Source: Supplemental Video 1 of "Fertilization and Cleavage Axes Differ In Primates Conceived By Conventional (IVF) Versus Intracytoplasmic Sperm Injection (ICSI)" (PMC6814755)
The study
The authors film living macaque and baboon oocytes after conventional in vitro fertilization (IVF) or injection of a single sperm (ICSI), following the sperm, the pronuclei and the first division. They also examine fixed, immunostained zygotes.

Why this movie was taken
It is part of the basic description of IVF, here in one rhesus monkey oocyte. Single panel, transmitted light, Hoffman modulation contrast (x20), grey-scale, with no fluorescent marker; the bright and dark edges come from the optics. Coloured labels were added by the authors: blue for the sperm head and the male pronucleus (MPn), pink for the female pronucleus (FPn). The movie is a short set of selected frames from a longer recording, from about 3 h after insemination (exact start not stated). Z-stacks (5 µm) in the study were taken every 5–15 min at this stage; the time between the selected frames is not given. No clock or scale bar is visible in the frames checked.

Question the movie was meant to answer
How do the sperm head, the oocyte's surface and shape, and the pronuclei behave over time after a sperm has bound in IVF?

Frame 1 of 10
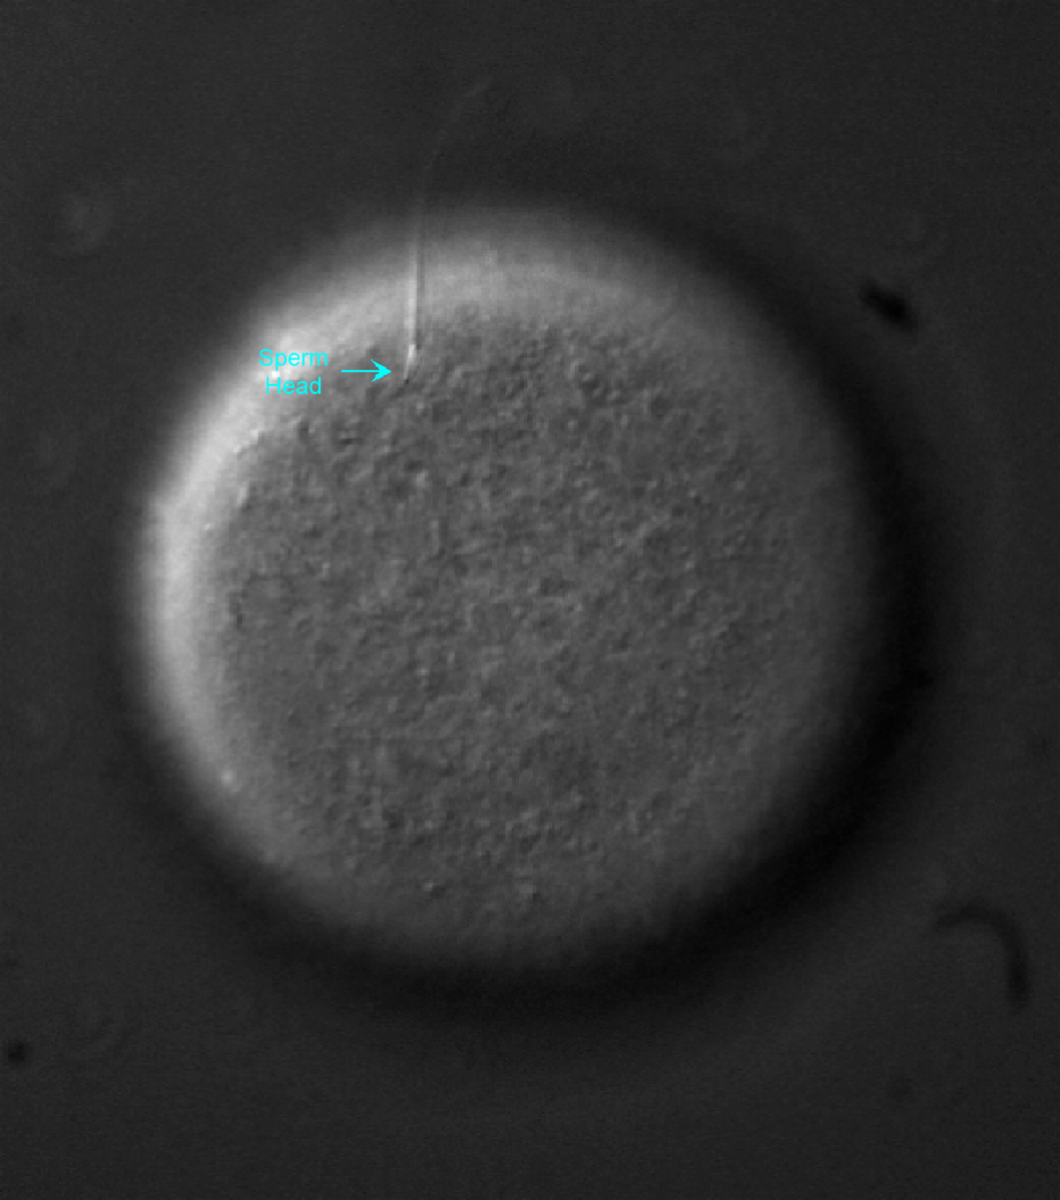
A rhesus egg has a sperm at its surface and, in this focal plane, shows no sign yet of a pronucleus. The labelled head lies at the margin of the granular cytoplasm, seen as a narrow profile, while the tail extends straight outward past the egg's edge. The tail is therefore still largely outside, and one still image cannot tell whether the head is only bound or has already fused with the oolemma. The egg is round and smooth, with no bulge or furrow, and its organelle-rich cytoplasm looks evenly granular. No zona pellucida rings it where the tail runs out, so the egg was probably inseminated without its zona, and the sperm met the oolemma directly. No polar body can be made out, so the meiotic stage cannot be read directly.

A mature mammalian oocyte waits at metaphase II. In other mammals, sperm fusion delivers PLCζ, which sets off calcium oscillations that release cortical granules and restart meiosis, so that the egg expels a second polar body. The sperm chromatin then exchanges protamines for histones and decondenses into the male pronucleus, while the maternal chromosomes form the female one. In primates the sperm also brings the centriole, whose microtubule aster helps draw the two together.

The recording will probe how the head enters, whether the cortex reacts locally, and where and when the pronuclei form and meet.

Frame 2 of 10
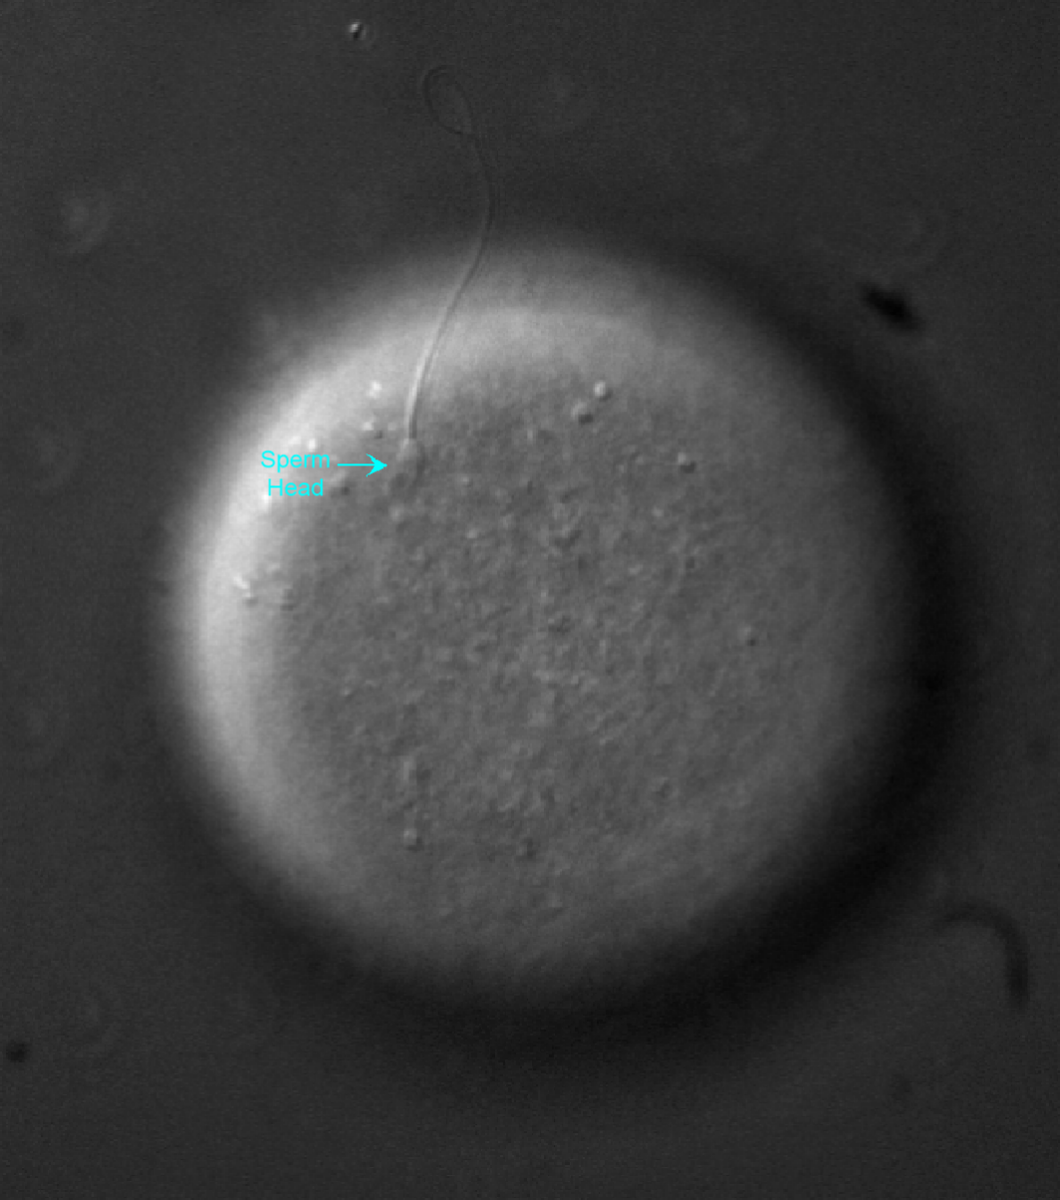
The sperm head has probably settled flat against the egg and may be starting to enter. It lies somewhat further in from the egg's edge, even allowing for the whole egg's drift, and it now shows a broader, fainter oval instead of a narrow profile. Macaque sperm heads are flat paddles, so a turn from edge-on to face-on explains this most simply; early decondensation after fusion could also broaden it. The focal plane has changed too, so the apparent inward shift may partly reflect a view nearer the curved surface, and fusion remains unproven.

The tail is still mostly outside. It has bent and its far end is looped, so it has moved between frames, by its own beating or passively. The cortex around the head raises no visible bulge, which gives no support here for an actin-rich fertilization cone like those of some other species. The brightest small round bodies now in focus lie in a rough ring at about 0.6 of the egg's radius, as particles on the outer surface would where the focal plane cuts the dome. The head lies just inside that ring, so it is probably still at or near the oolemma. No pronucleus is visible.

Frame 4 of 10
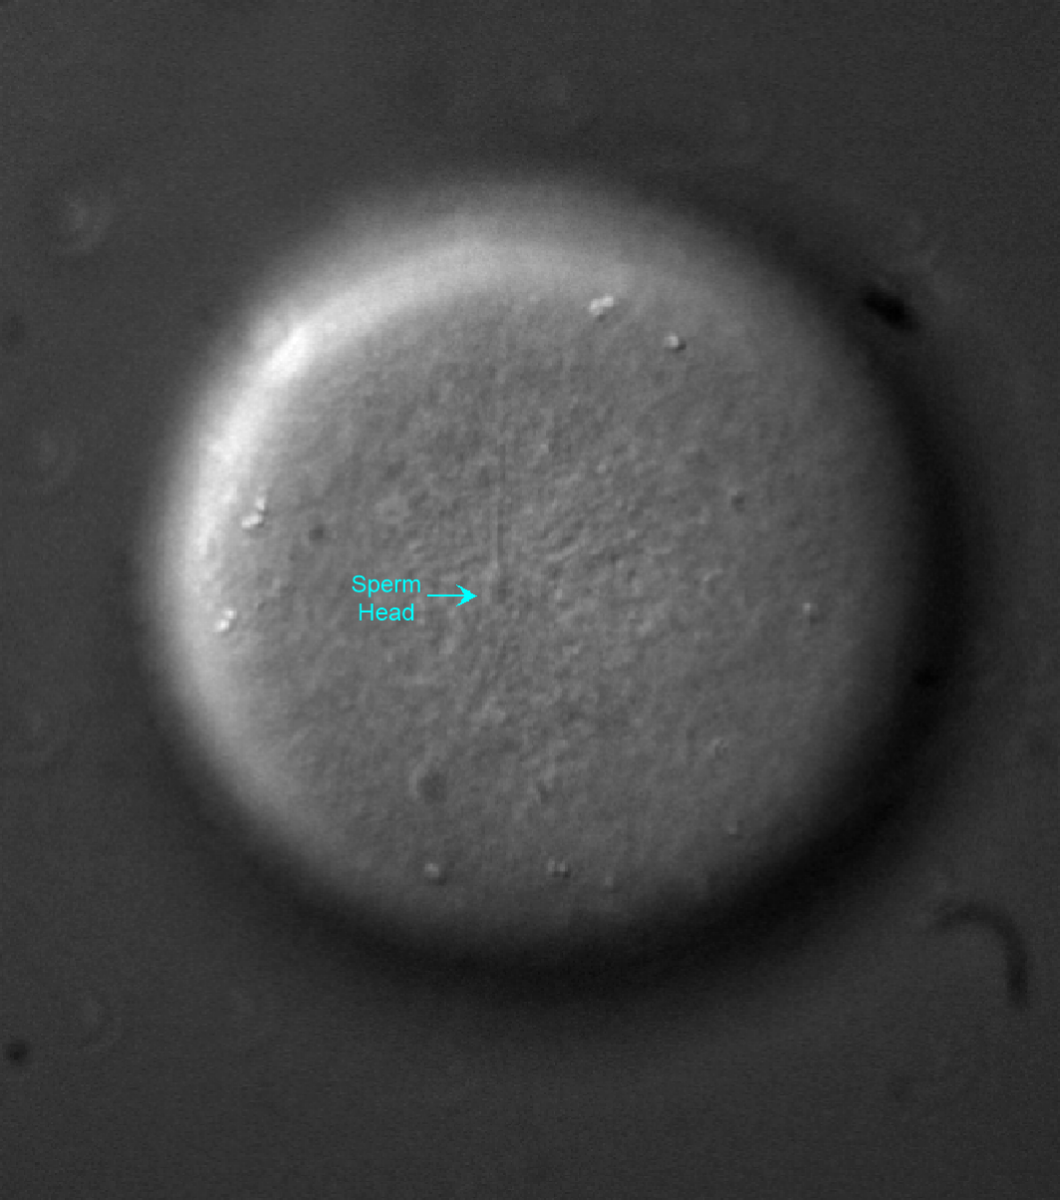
The sperm has been carried from near the margin to the middle of the egg's outline, and it is probably being taken in head first with the tail trailing. In the intermediate frame 3 the head is still a flat oval seen face-on and the tail still waves outside the egg, yet the head already lies further across. At a typical egg size its distance from the egg's centre falls from about 27 to 21 and then 5 µm, which the egg's drift does not explain.

Because the move begins while the tail is outside, it need not be travel through the cytoplasm. The authors describe the cortex rotating toward the middle, carrying the bound sperm. That fits, although no surface particle can be followed with confidence here to prove it.

By frame 4 the tail shows only as a faint, straight line over the granular cytoplasm, with no outer portion in focus. The loss of its bends suggests that it is held by the cytoplasm or against the oolemma rather than beating freely. The head is small and faint, so it may lie out of focus on the dome of the egg, and any decondensation is at most early. Tail entry is known in many mammals and brings in the centriole-bearing neck; an aster could later position the paternal chromatin, but none can be seen here. The egg stays round, without an obvious entry bulge.

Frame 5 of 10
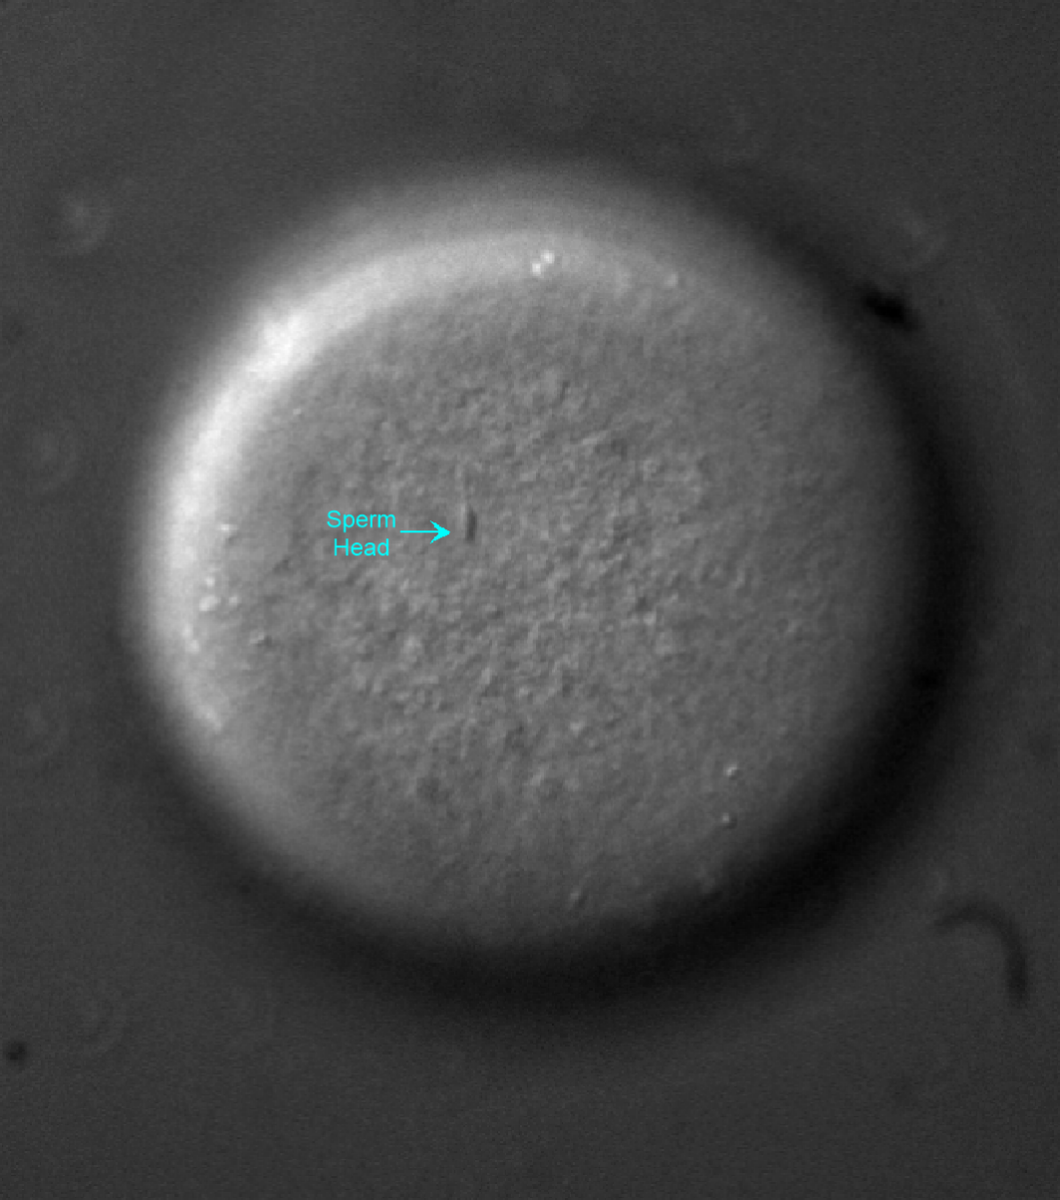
The sperm nucleus is still compact, so the paternal chromatin has probably not yet decondensed much. The head is now a sharp, narrow rod in line with a short visible stretch of tail. Its length is roughly one-twentieth of the egg's width, or about 5 µm if the egg is a typical 100-110 µm, close to an intact macaque head. This weakens the early-decondensation reading of the broad oval in frame 2 and favours a flat head turning between face-on and edge-on. In mammals generally, swelling follows once egg glutathione reduces the protamine disulphide bonds and histones replace the protamines.

The head lies somewhat back toward the side its tail trails to, beyond the egg's small drift. Bright granules near the margin have shifted broadly the same way, so the egg may have rolled slightly, though refocusing contributes; directed transport need not be involved. Head and cytoplasmic granules are sharp together, which fits a sperm inside or just beneath the cortex but does not prove it. No entry bulge or pronucleus is visible.

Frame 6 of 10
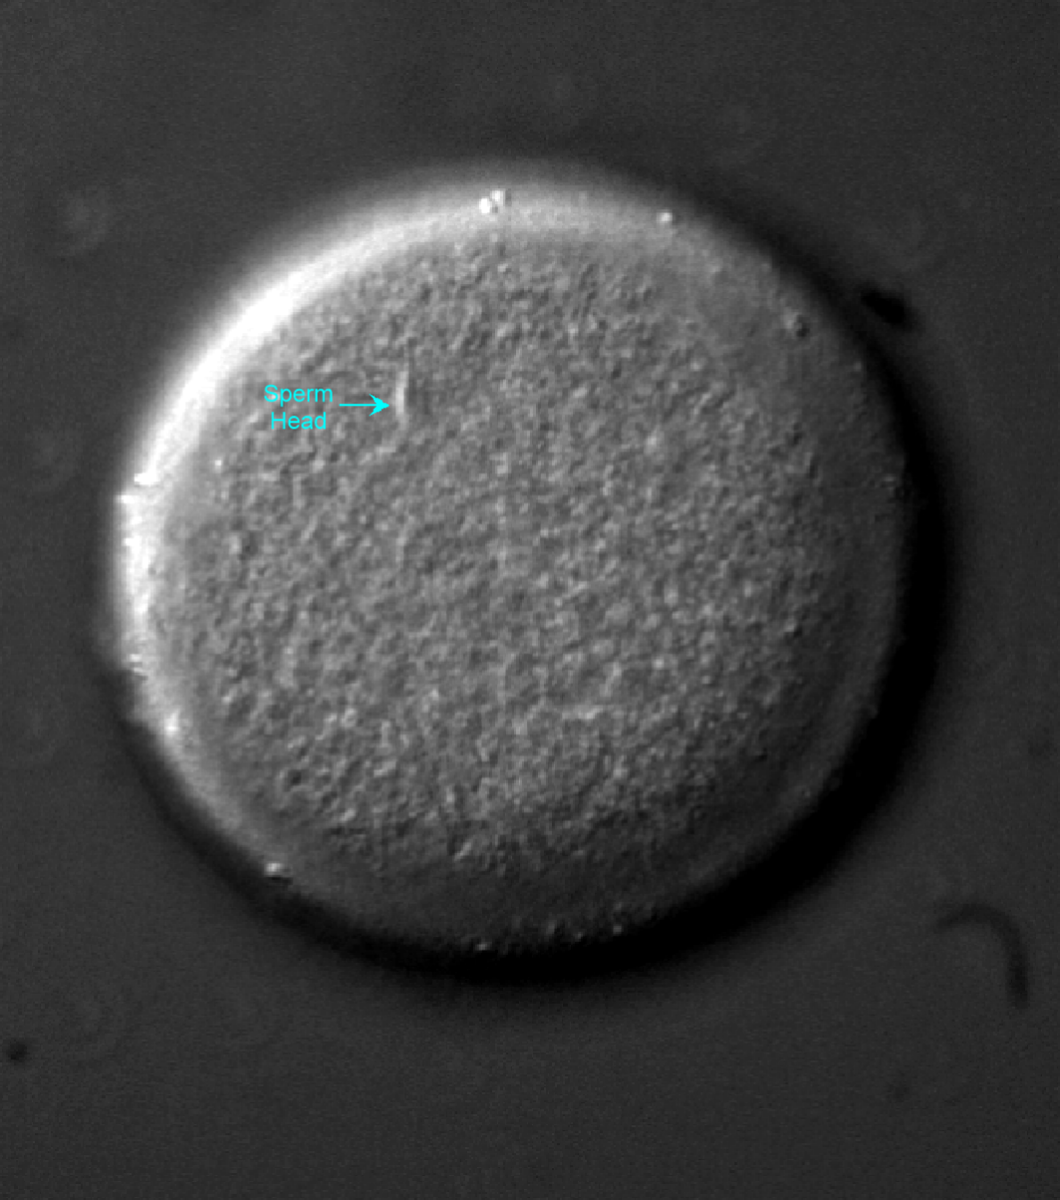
The sperm is now probably inside the egg, with its nucleus still unexpanded. The egg's margin is sharper, and the bright surface particles that earlier ringed the face now sit at the rim, so the focus has moved close to the widest part of the cell. A head this legible about halfway from centre to margin is then hard to place on the upper or lower surface, which strengthens the case for incorporation left open earlier.

The head lies some 15-20 µm nearer the margin, assuming a typical egg size, far more than the egg's drift. A bright pair of surface particles, probably the same pair as before, has also moved about 10 µm outward, so a roll of the egg probably explains much of the move. The authors instead describe the cytoplasm expanding outward as the egg activates and carrying the sperm head to the cortex. The outline does look larger, but the change of focus would enlarge it too, so expansion is not proven here.

The head remains a narrow streak; its extra length probably includes the neck or tail, and its reversed shading is an optical effect. The paternal chromatin therefore shows no obvious swelling, and no pronucleus is visible. The cortex above the head stays smooth, again without an entry bulge.

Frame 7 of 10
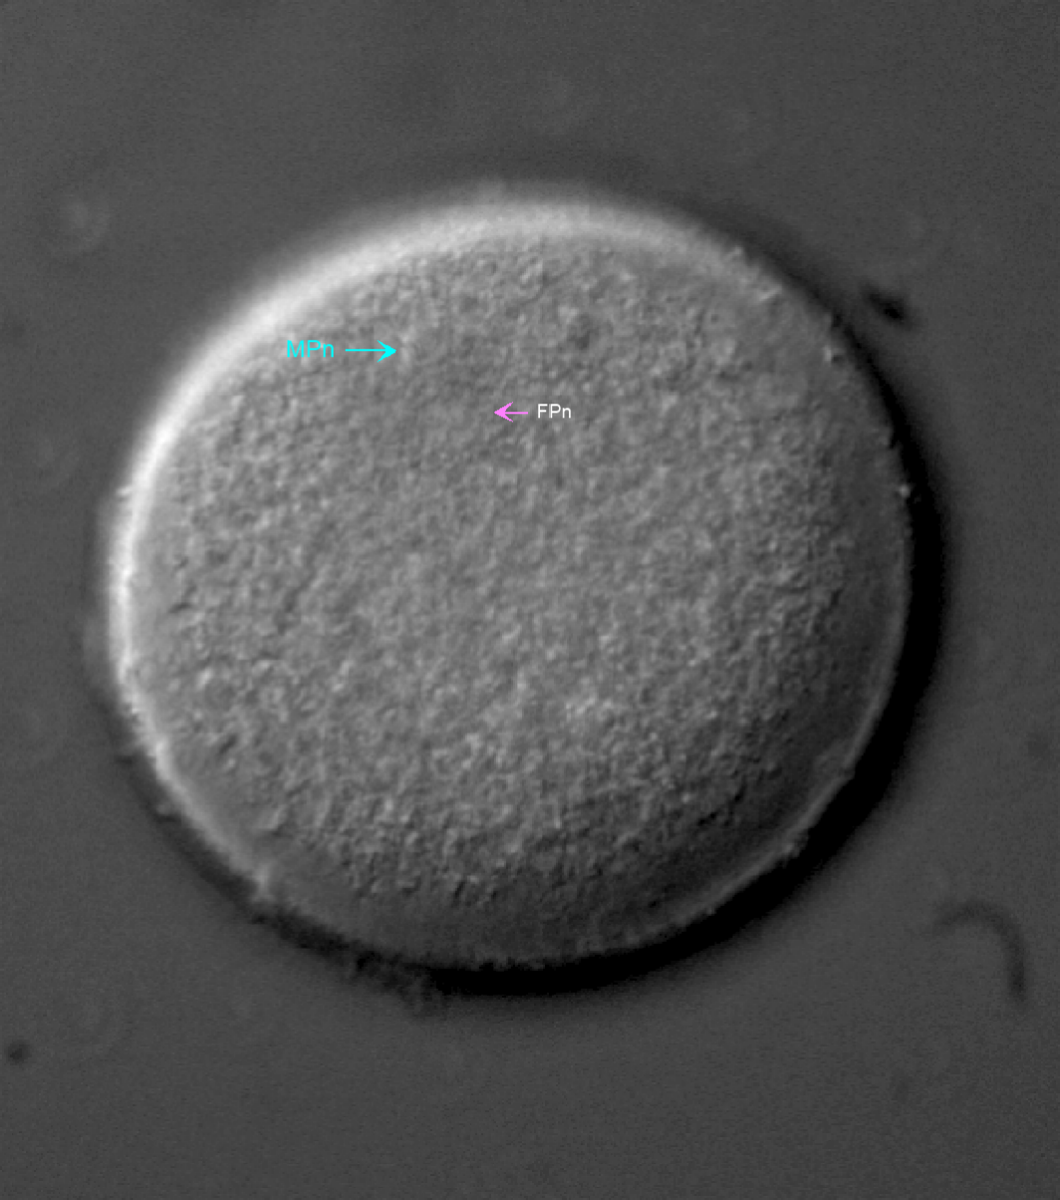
The egg has moved from holding a compact sperm to being a two-pronucleus zygote. The authors now mark a male pronucleus near where the rod-like head lay, so the sperm was inside, as suspected. Its chromatin has presumably exchanged protamines for histones and gained a nuclear envelope. A female pronucleus implies that meiosis II has resumed and finished, although no second polar body can be identified here.

The pronuclear outlines are faint. The area between the two labels is somewhat smoother than the granular cytoplasm, as expected where nuclei exclude organelles, but neither boundary nor nucleoli can be read confidently.

The pronuclei are already close, their marks no more than about 15 µm apart at a typical egg size, and well off-centre. A sperm aster may have drawn the female one over, since blocking microtubules prevents pronuclear apposition in human and rhesus eggs (PMC13300789), or it may have formed nearby; the skipped interval hides which. The margin beside them looks slightly flatter, but it already did in frame 6, and the opposite margin is flattened too, along the axis of the optical shading. That gives little support for a local cortical response.

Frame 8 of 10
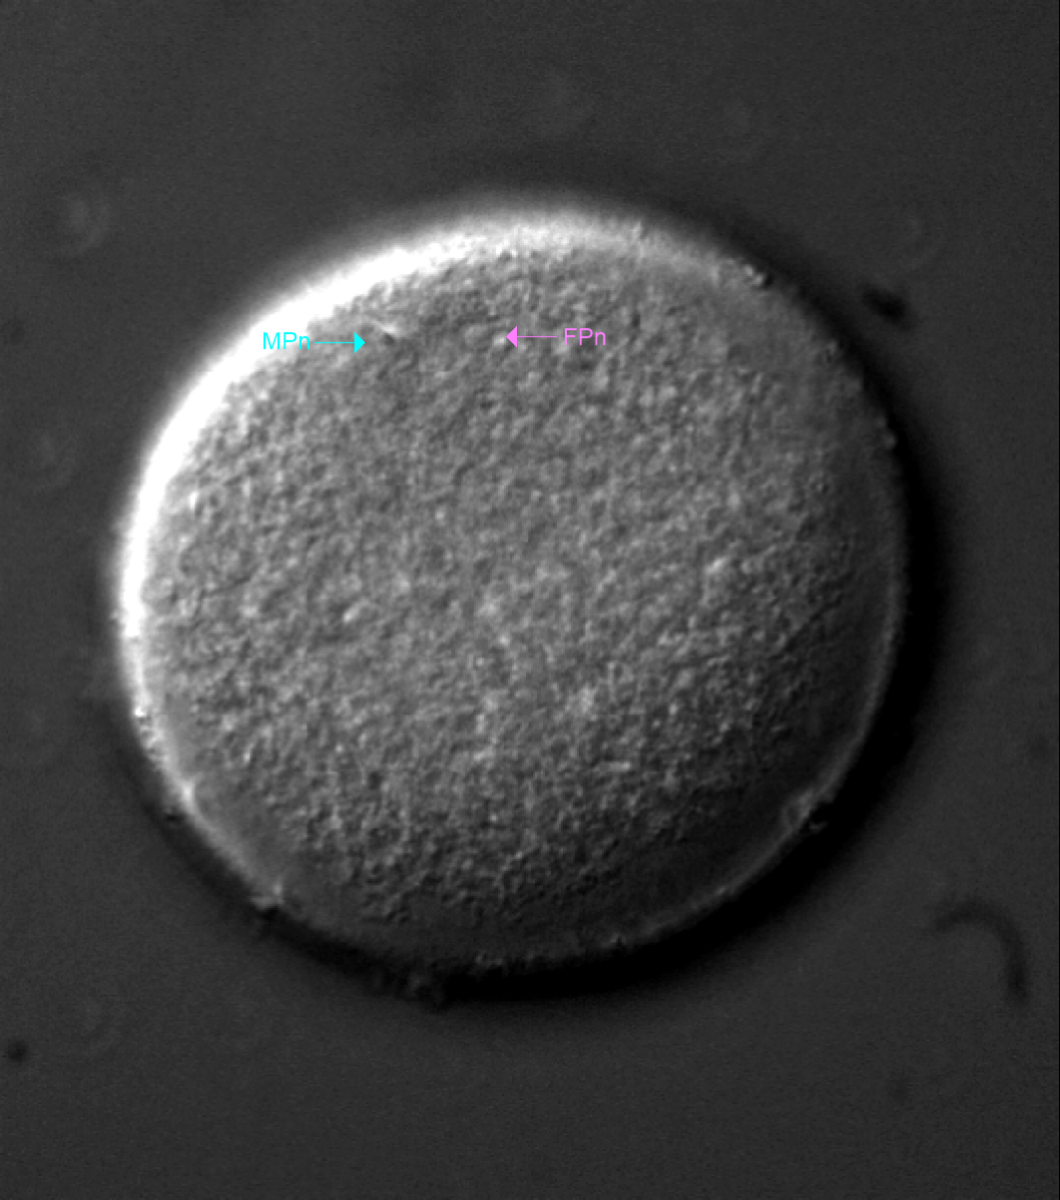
The two pronuclei stay paired in the outer part of the egg, and the female one has probably swung round to lie beside the male, roughly parallel to the nearby cortex. Its marked position is about 10 µm from the previous one at a typical egg size and closer to the margin, while the male mark shifts only about 4-5 µm, so neither drift nor a uniform shift of the whole egg explains the change. Label placement and focus could account for part of it, because the boundaries remain hard to trace.

The marks now span nearly 20 µm instead of about 15 µm. If they indicate outer edges, this would fit two adjacent pronuclei that are growing by nuclear import, but the gap between them cannot be measured. Microtubules of the sperm aster, with dynein, probably hold such pairs together in primates.

A short, sharp streak beside the male pronucleus could be retained sperm tail or a nuclear edge. The neighbouring margin still looks slightly flattened, without a discrete bulge.

